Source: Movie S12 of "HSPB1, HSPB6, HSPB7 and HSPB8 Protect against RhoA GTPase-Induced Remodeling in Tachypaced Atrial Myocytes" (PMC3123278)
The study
The authors use HL-1 cells, a line derived from adult mouse atria, as a culture model of atrial fibrillation. They pace the cells electrically at a fast rate (4 Hz, tachypacing; 1 Hz is the control) and overexpress each of the ten human small heat shock proteins (HSPB1-10) in turn, then measure calcium transients.

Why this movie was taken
It is one of a series with one movie per condition. These cells were transfected with HSPB10 and tachypaced at 4 Hz for 8 hours before imaging. They are loaded with Fluo-4-AM (green, brighter when calcium rises) and filmed live on a spinning-disc (Nipkow) confocal with a 40x objective at 37°C. According to the methods, cells are stimulated at 1 Hz during recording. Single panel, 200 frames. The caption states 2 ms intervals, but no clock is printed, so the real duration is unsure. No scale bar. Transfected cells were selected with anti-CD8 beads; nothing is labelled in the frames.

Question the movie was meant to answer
What do calcium transients look like in HSPB10-overexpressing myocytes after tachypacing?

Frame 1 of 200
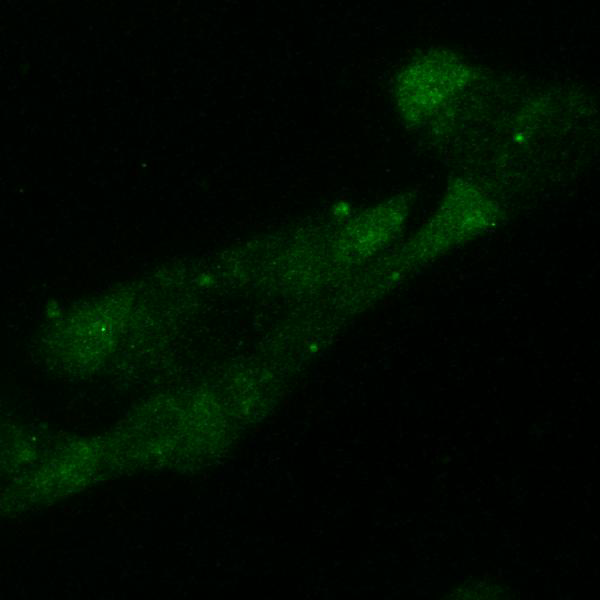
These HL-1 atrial myocytes lie end to end and side by side in a loose strand, an arrangement that probably lets gap junctions pass excitation between them. In a healthy atrial myocyte, each action potential opens L-type calcium channels, and the calcium that enters triggers ryanodine receptors to release much more from the sarcoplasmic reticulum. SERCA and the sodium-calcium exchanger then clear it, so Fluo-4 should flash and fade with each beat. In other work on this model, hours of tachypacing shrink this transient, along with L-type channel loss, calpain activation and damage to the contractile apparatus. The experiment asks whether HSPB10, a small heat shock protein best known from the sperm tail (also called ODF1), preserves the transient after 8 hours at 4 Hz.

At this moment the cells appear to be at low calcium, probably between beats: Fluo-4 is dim and diffuse throughout the strand, with no release wavefront. The brighter oval areas are probably nuclei or thicker cell bodies, where more dye is sampled, and the rounded cell at the upper end may simply be thicker or more heavily loaded. The small bright dots could be blebs or trapped dye; one frame cannot identify them as calcium sparks. Nor can it distinguish rest from a transient already blunted by pacing.

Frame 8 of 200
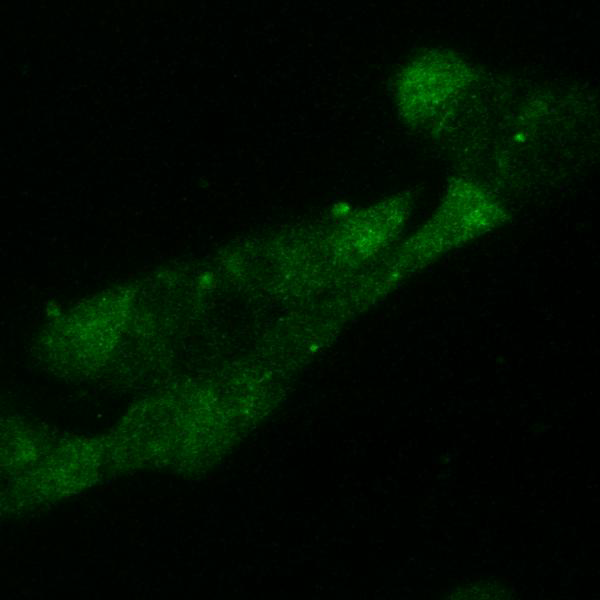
The myocytes rest at low calcium until frame 7, then begin to release calcium at frame 8. Fluo-4 jumps in that single frame by about 17% averaged over the cells, in the two tapered cells, the long shaft and the broad cell bodies lower in the strand together. With no front travelling between them, the pacing pulse has probably depolarised these cells almost at once, opening L-type channels and then ryanodine receptors. The earlier waver, about 8% either way on a four-frame cycle, brightens every object alike and is probably illumination or camera timing; this step exceeds it.

The rounded cell and the flat cell beside it have not yet risen, so they may be excited later or respond more weakly.

The pinpoint flashes appear in one frame, at new places each time, and look smaller than a typical calcium spark, so they are more likely detector noise. The dots along the cell margins persist, which fits blebs or trapped dye. HSPB10's effect cannot be judged until a peak appears.

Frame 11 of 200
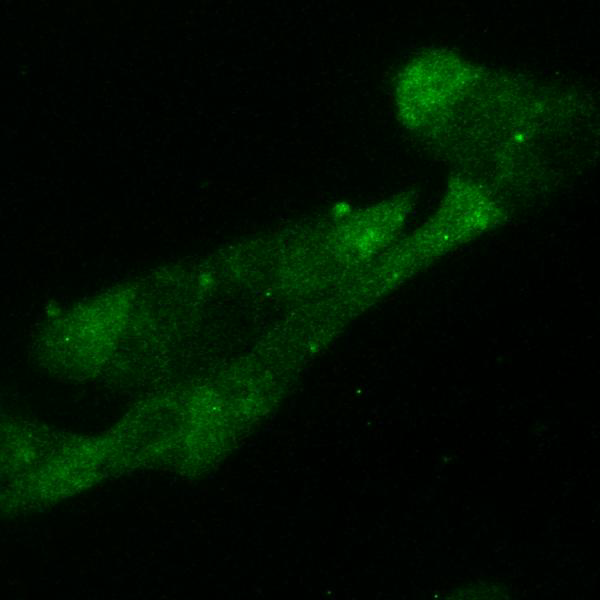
The myocytes complete their first calcium release, reaching a peak by frames 10 to 11, two to three frames after it began. Averaged over the cells, Fluo-4 is then about 40% above rest, so this is a real though modest transient: L-type entry has triggered the sarcoplasmic reticulum throughout the connected strand. The tapered cells, the shaft and the broad lower cells have risen by frame 9 or 10. The rounded cell and the flat cell beside it follow about one frame behind, as if excitation reaches this pair later or their release starts more slowly. The flat cell then brightens proportionally most, by roughly three quarters, while the rounded cell gains only about a fifth.

The separate cell below does not respond and the marginal dots hardly do, so a brighter lamp cannot explain the rise. The lower broad cell shows a dark oval with a bright rim, probably a nucleus, that scarcely gains signal. If frames really are 2 ms apart, the rise took under 6 ms, faster than a usual cell-wide transient, so the stated interval is doubtful.

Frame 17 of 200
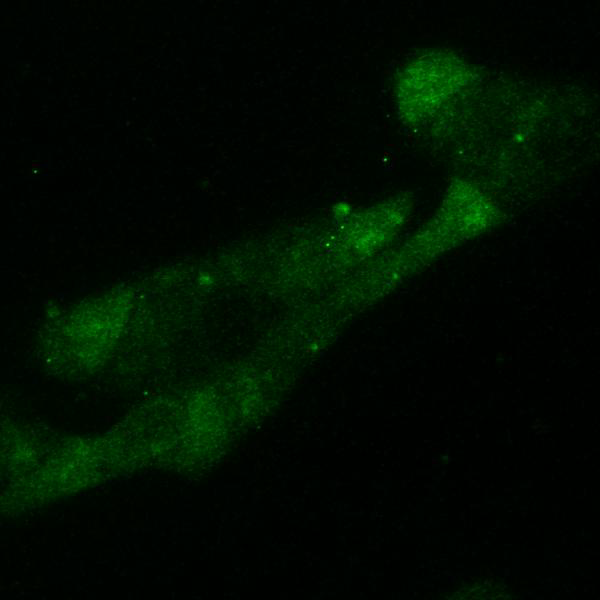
The myocytes are now clearing the calcium they released at frames 8 to 11. Averaged over the cells, Fluo-4 falls steadily from about 40% above rest to about 24% above it by frame 17, so roughly 60% of the rise remains. This smooth decline is what SERCA and the sodium-calcium exchanger should produce. The dips at frames 13, 14 and 17 and the recovery at 15 and 16 are the shared four-frame flicker riding on it.

The cells do not recover equally. The flat cell beside the rounded one has already lost more than half of its large rise, whereas the rounded cell has fallen only slightly. The thick, bright cell bodies also hold their signal longer than the thin cytosol, perhaps because they include nuclei, where calcium drains more slowly.

If frames were 2 ms apart, 40% of the transient would have cleared in about 14 ms, implausibly fast for these transporters, so the true interval is probably longer. The cluster of pinpoints beside the tapered cell lasts a single frame and is more likely noise than calcium sparks.

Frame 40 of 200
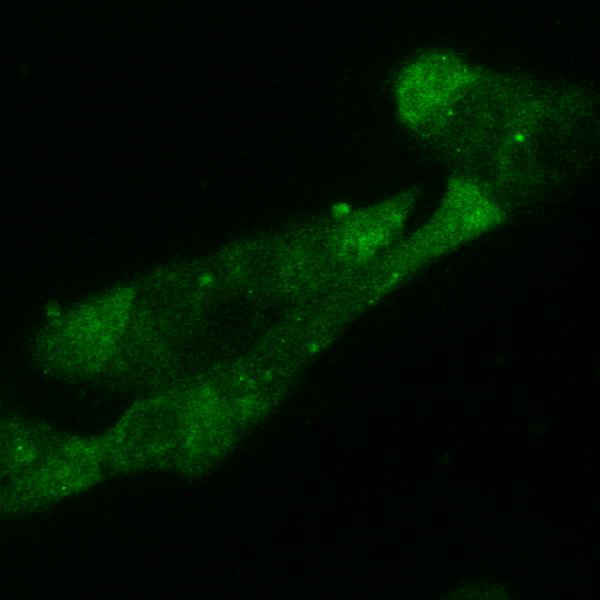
The myocytes finish clearing the first calcium transient, then fire a second. Fluo-4 continues its smooth decline and is back at rest by about frames 35 to 37. At frame 38 it rises again across the tapered cells, the shaft and the broad lower cells, and by frame 40 the average is again about 40% above rest. This onset comes 30 frames after the first, and the matching size suggests that the sarcoplasmic reticulum refilled in between.

If each release answers a 1 Hz pulse, frames are about 33 ms apart rather than 2 ms; the rise then takes under 100 ms and recovery most of a second, which suits a myocyte.

The rounded and flat cells again rise about a frame later than the rest. The dim oval in the broad lower cell hardly brightens while its rim does, so release is mainly cytosolic. The separate cell below stays unchanged, which argues against brighter illumination. The cells therefore still couple excitation to release after tachypacing, but without controls neither HSPB10 protection nor blunting can be judged.

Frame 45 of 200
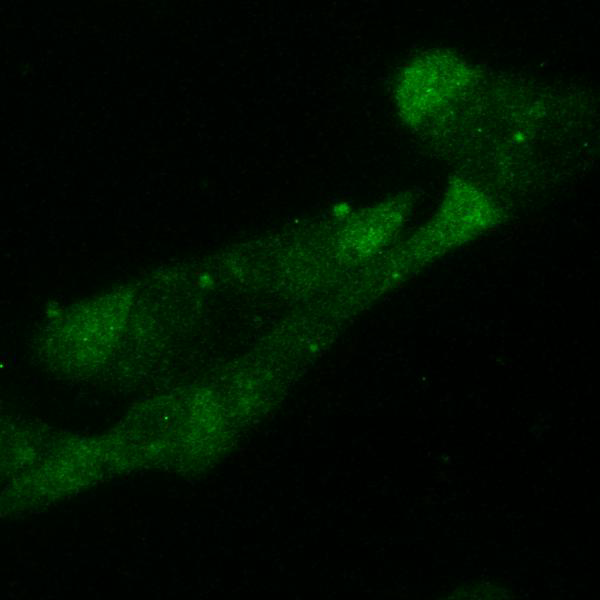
The myocytes pass the peak of their second transient and start to clear it. Fluo-4, averaged over the cells, slips from about 40% to about 28% above rest by frame 45, leaving roughly 70% of the rise. The decline is smooth; the dips at 42 and 45 and the recovery at 43 and 44 belong to the shared four-frame flicker, which changes every cell by the same proportion. SERCA and the sodium-calcium exchanger can account for this fall, about 170 ms after the peak if the releases follow 1 Hz pulses.

The flat cell and the rounded one reach their peaks only around frames 41 to 43, so that pair again runs slightly behind the tapered cells.

The dim oval in the broad lower cell keeps its brighter rim, as expected if the surrounding cytosol is still loaded with calcium while the oval itself hardly takes part. How much this transient owes to HSPB10 cannot be told from these cells alone.

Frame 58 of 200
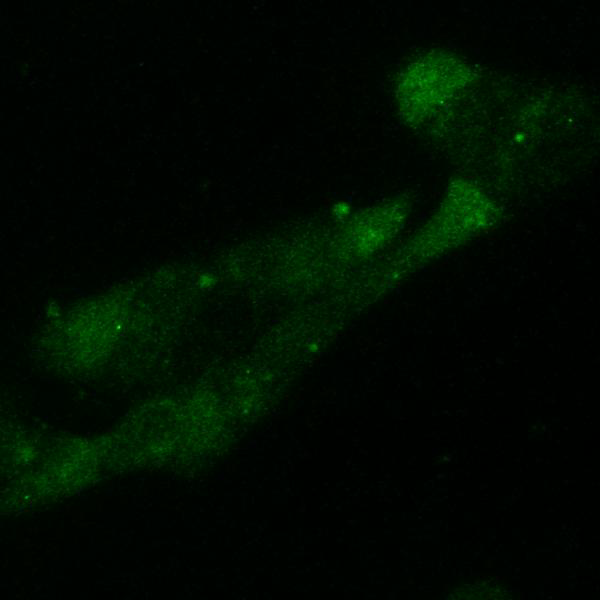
The myocytes are most of the way through recovery from the second transient. Fluo-4 falls steadily across the strand and by frame 58 is only about 7% above rest, with about a sixth of the rise left. The small brightening at 56 is the recurring flicker. The rate slows as calcium drops, as expected when SERCA and the sodium-calcium exchanger have less to remove. If frames are about 33 ms apart, the average rise halves in about 300 ms.

Recovery is uneven. The flat cell beside the rounded one is already at rest and the thin shaft nearly so, while the rounded cell and the bright body of the shorter tapered cell keep a little extra signal. Those thicker regions may include nuclei, or simply clear more slowly.

The cell outlines hold still, so the beat just recorded had no obvious contraction; weak shortening could still be too small to see. Whether a decay of this speed is normal or slowed by tachypacing needs a control.

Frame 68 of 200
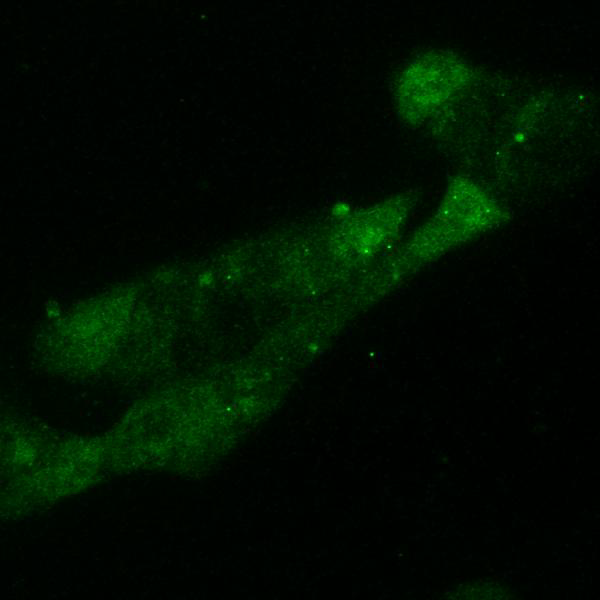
The myocytes return to rest by frame 67 and then begin a third calcium release at frame 68, exactly 30 frames after the second began. Fluo-4 brightens in one frame, by about 16% on average, in both tapered cells, along the shaft of the long one and in the broad lower cells. The paced rhythm is therefore holding, with each pulse still opening enough L-type channels to trigger ryanodine receptors.

The rounded cell and the flat cell beside it have not risen yet, as at the start of the earlier releases. They probably lag because excitation reaches them later through a weak junction, or because they are less excitable. A lamp fluctuation would brighten every cell in proportion, so this unevenness supports a real calcium rise.

The extra pinpoints inside the tapered cells could be release sites, but similar dots outside the cells and their dependence on local brightness favour detector noise. No contraction is visible.

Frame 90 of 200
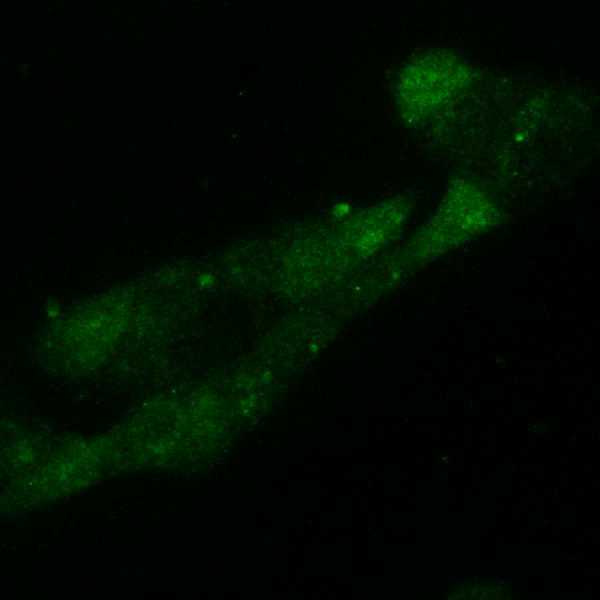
The myocytes complete the third transient and clear most of it. Fluo-4 peaks at frames 70 to 71, again about 40% above rest on average, and then falls smoothly to about 7% above rest by frame 90. The rounded and flat cells have joined by frame 70 or 71, about a frame behind the others, so they respond late rather than failing to respond. Half of the average rise is gone after about nine frames, some 300 ms if the beats are at 1 Hz, a plausible speed for SERCA and the sodium-calcium exchanger.

An oval area behind the tip of the shorter tapered cell fills in with the others but fades more slowly and is still visible at 90 while the shaft has dimmed. The paler centre in the wide end of the long tapered cell behaves similarly. If these are nuclei, calcium is entering through nuclear pores after the cytosolic rise and leaving more slowly, as described in ventricular myocytes (PMC6373492); a slight focus shift could add to it.

Three releases of equal size suggest that the stores refill fully between beats.

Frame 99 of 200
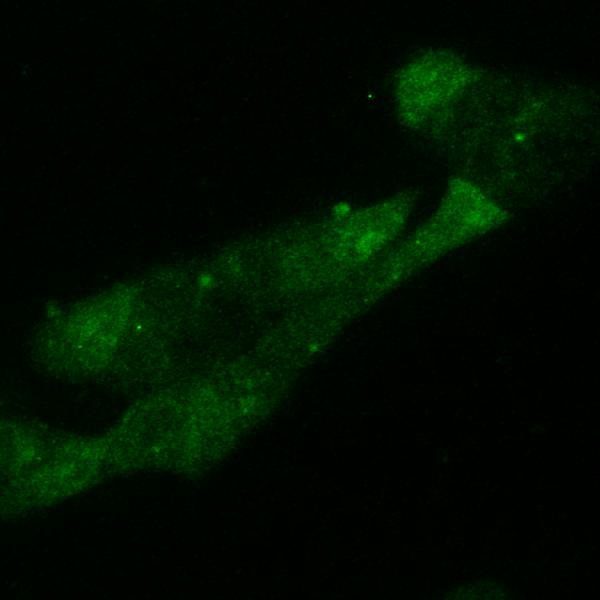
The myocytes settle to rest by frame 97 and then fire a fourth calcium release, beginning at frame 98, again 30 frames after the last. By frame 99 about four fifths of the average rise is already present, in the cytosol of both tapered cells, the long shaft and the broad lower cells. The rounded cell and the flat cell beside it are only part of the way up, so they still trail by about a frame.

The lower cell's dark oval stays dim inside a brighter rim, and the oval behind the shorter tapered cell's tip blends into brighter cytosol, as expected when release reaches the cytosol first. Most dots along the margins change little, which argues against the lamp. The cell edges look fuller because thin cytosol gains proportionally most; clear shortening is not visible.

Four onsets spaced exactly 30 frames apart are best explained by 1:1 capture at 1 Hz, which puts frames about 33 ms apart. The release is modest but reliable; its size needs a control to show what HSPB10 contributes.

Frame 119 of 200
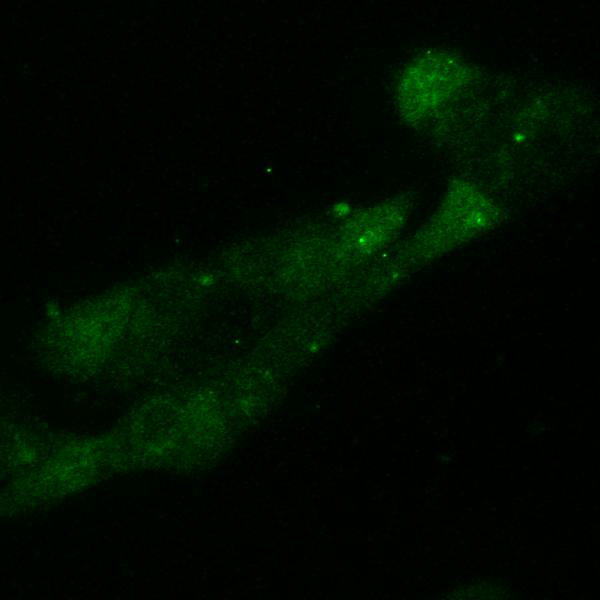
The myocytes peak at frames 100 to 101 and then clear the fourth transient. Fluo-4 falls smoothly from about 40% to about 7% above rest by frame 119; the apparent plateaus and wavering are the shared flicker. The fade is seen in the tapered cells, the shaft, the broad lower cells and also the flat and rounded cells, although the rounded cell takes longer. The marginal dots hardly fade, which argues against lamp dimming.

At about 33 ms per frame, half of the average rise is cleared in roughly 300 ms, and most of it within 630 ms of the peak, reasonable for SERCA and the sodium-calcium exchanger.

The oval behind the shorter tapered cell's tip stands out again as its surroundings dim. If it is a nucleus, calcium is leaving it later than the cytosol. The pinpoints keep changing place, which still favours noise over sparks. HSPB10's effect remains open without a control.

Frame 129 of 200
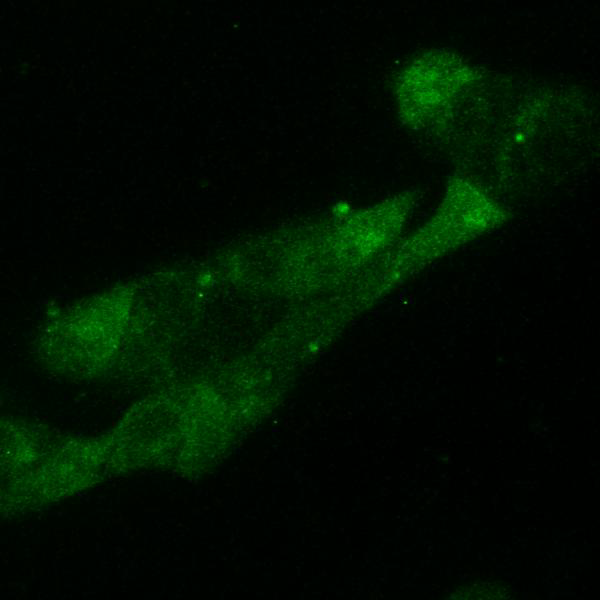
The myocytes fire a fifth paced calcium transient on schedule. They reach rest by frame 127, begin to rise at 128, and by 129 show about four fifths of the full average rise across both tapered cells, the long shaft and the broad lower cells. The onset again comes 30 frames after the last, so each pacing pulse is still captured.

The rounded cell and the flat cell beside it are only part of the way up at 129, because they follow about a frame, or 33 ms, behind. The separate cell below does not change at all, which a brighter lamp would not explain; it may be unexcitable, uncoupled or not a responding myocyte. The lower cell's dark oval stays dim inside bright cytosol, as expected early in sarcoplasmic reticulum release.

If these beats follow 1 Hz pulses, frames are about 33 ms apart; at 2 ms, the cells would be beating near 17 Hz, which is implausible. L-type entry therefore probably still triggers release after tachypacing, but whether HSPB10 preserves its size needs the control movies.

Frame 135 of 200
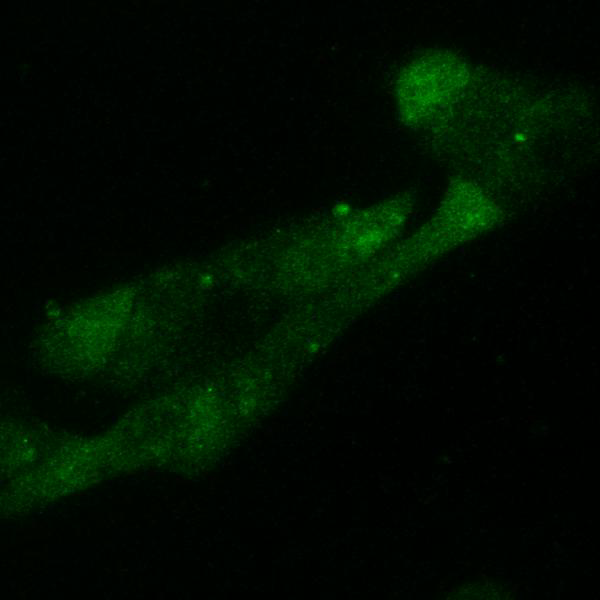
The myocytes peak at frames 130 to 131 and have begun clearing the calcium by 135, when about 70% of the average rise remains. The wavering before 135 is the shared flicker on top of a smooth fall. At about 33 ms per frame, the decline starts roughly 100 ms after the rise began, a plausible time for SERCA and the sodium-calcium exchanger to overtake release.

The cells follow different courses. The flat cell beside the rounded one rises late, peaks at about 130 to 131, and has already lost around half of its rise. The rounded cell also rises late but holds its level through 135. Thin cytosol in the flat cell may clear quickly, while the rounded cell's thickness, dye load or weaker uptake may slow it.

The tapered tips look softer as they dim, mostly because frame 135 falls at a low point of the flicker; no clear contraction is visible. How this size and speed compare with untreated cells remains to be seen.

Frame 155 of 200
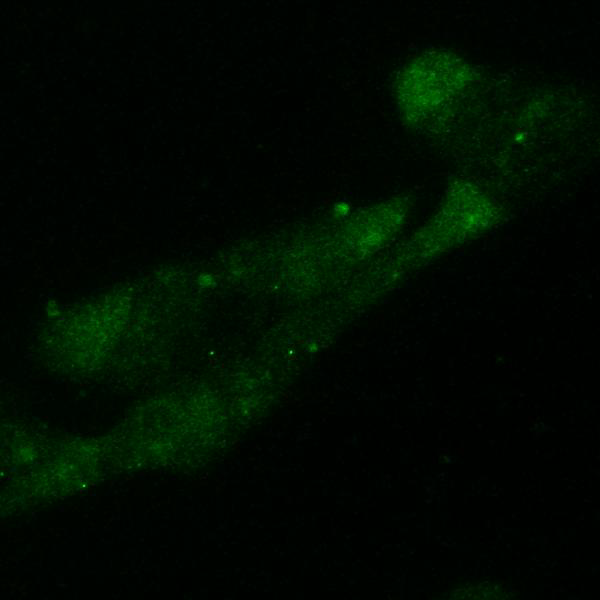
The myocytes finish clearing the fifth transient and are back at rest by frame 155. Fluo-4 falls smoothly throughout, slowing as it nears the resting level; the wavering is the shared flicker, and frame 155 looks especially dim because it falls at a low point of that cycle. This also explains why the marginal dots weaken in that frame.

Rest here is the same as before the earlier transients, so there is no sign of bleaching or of calcium building up from beat to beat. At about 33 ms per frame, 155 is about 900 ms after the rise began, late in a 1 Hz cycle, by which time SERCA and the sodium-calcium exchanger have removed the released calcium.

The flat cell reached rest well before the others, and the rounded cell and the bright cell bodies were the last to recover. If the rhythm holds, the next release should begin near frame 158. HSPB10's effect remains open without a control.

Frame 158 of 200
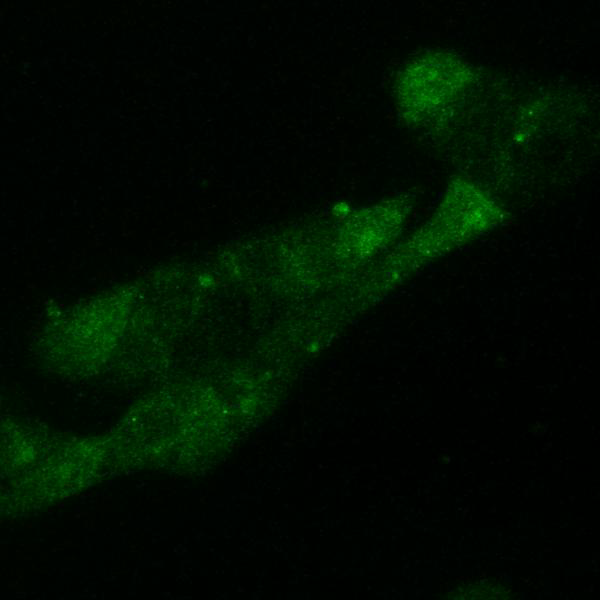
The myocytes answer the next pacing pulse at frame 158, again 30 frames after the last onset. They stay at rest through 157, then Fluo-4 rises by about 16% on average within one frame in both tapered cells, along the long shaft and in the broad lower cells. L-type entry has triggered release there almost together. The rounded cell and the flat cell beside it have not yet moved, and the marginal dots gain little, so a brighter lamp is unlikely; this pair lags at the start of each beat.

The wide end of the long tapered cell looks sharper and its corner seems to reach toward the flat cell. A shortening cell would pull the corner in, and the displacement is very small, so thin cytosol at the edge becoming brighter is the simplest reading. Contraction is not shown.

With evenly spaced releases of similar size, 1:1 capture at 1 Hz is the best explanation. How weak the release is, and what HSPB10 does to it, still need the control movies.

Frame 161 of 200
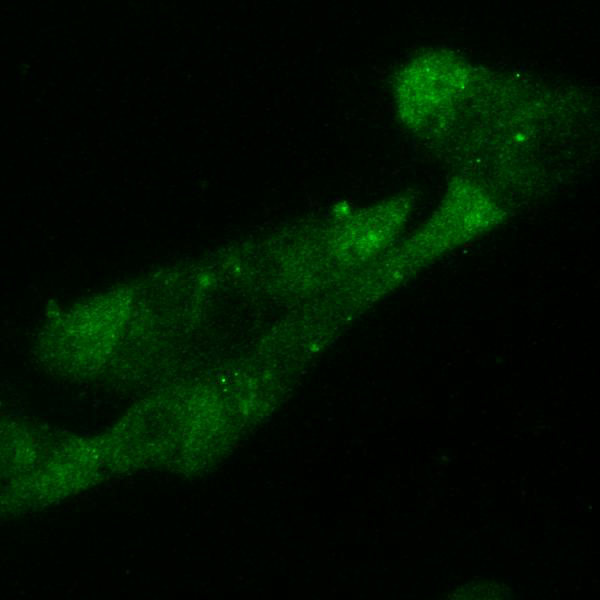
The myocytes bring the sixth calcium release to its peak. Fluo-4 climbs steeply through frame 159 in the tapered cells, the shaft and the broad lower cells and tops out at 160 to 161, about 40% above rest on average. The low point of the flicker near 159 hides part of this climb. The rounded cell and the flat cell beside it make most of their rise between 159 and 160, about one frame behind, and the flat cell fills in clearly by 161.

At about 33 ms per frame, the whole rise takes under 100 ms. No front is seen within the lower strand, which fits near-simultaneous excitation, but the repeated delay in the upper pair suggests a slower step to those cells, perhaps a weak gap junction or slower triggering.

The lower cell's dark oval stands out against its brighter cytosol. The marginal dots and the separate cell below change much less, which argues against the lamp. The timing supports 1 Hz capture; HSPB10's effect on transient size still needs controls.

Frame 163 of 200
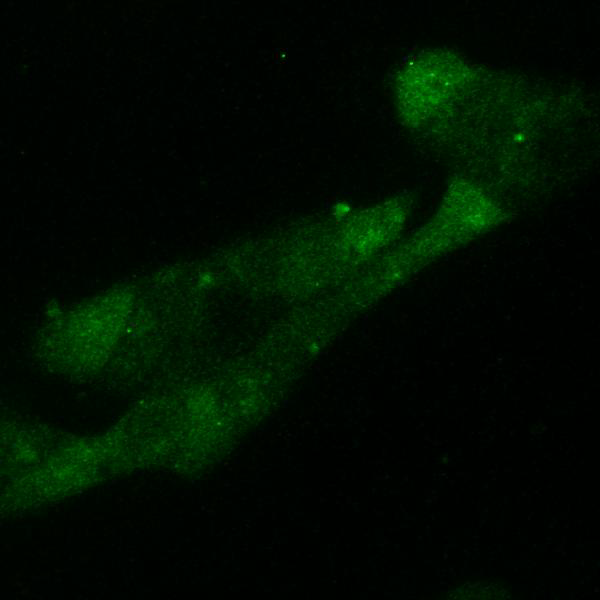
The myocytes have just passed the peak of the sixth release and are only starting to clear it. By frame 163 about 84% of the average rise remains, in both tapered cells, the shaft and the broad lower cells; the flat cell beside the rounded one has begun to fall a little faster, and the rounded cell holds its level. Frames 162 and 163 look much dimmer mainly because the shared four-frame flicker reaches its low point there, and it dims every object alike.

At about 33 ms per frame only about 100 ms has passed since the peak, so SERCA and the sodium-calcium exchanger should have removed only a small part of the calcium, as seen.

The lower cell's dark oval loses contrast in this dim frame, but its own signal does not change, so this does not show calcium entering it. HSPB10's effect remains open.

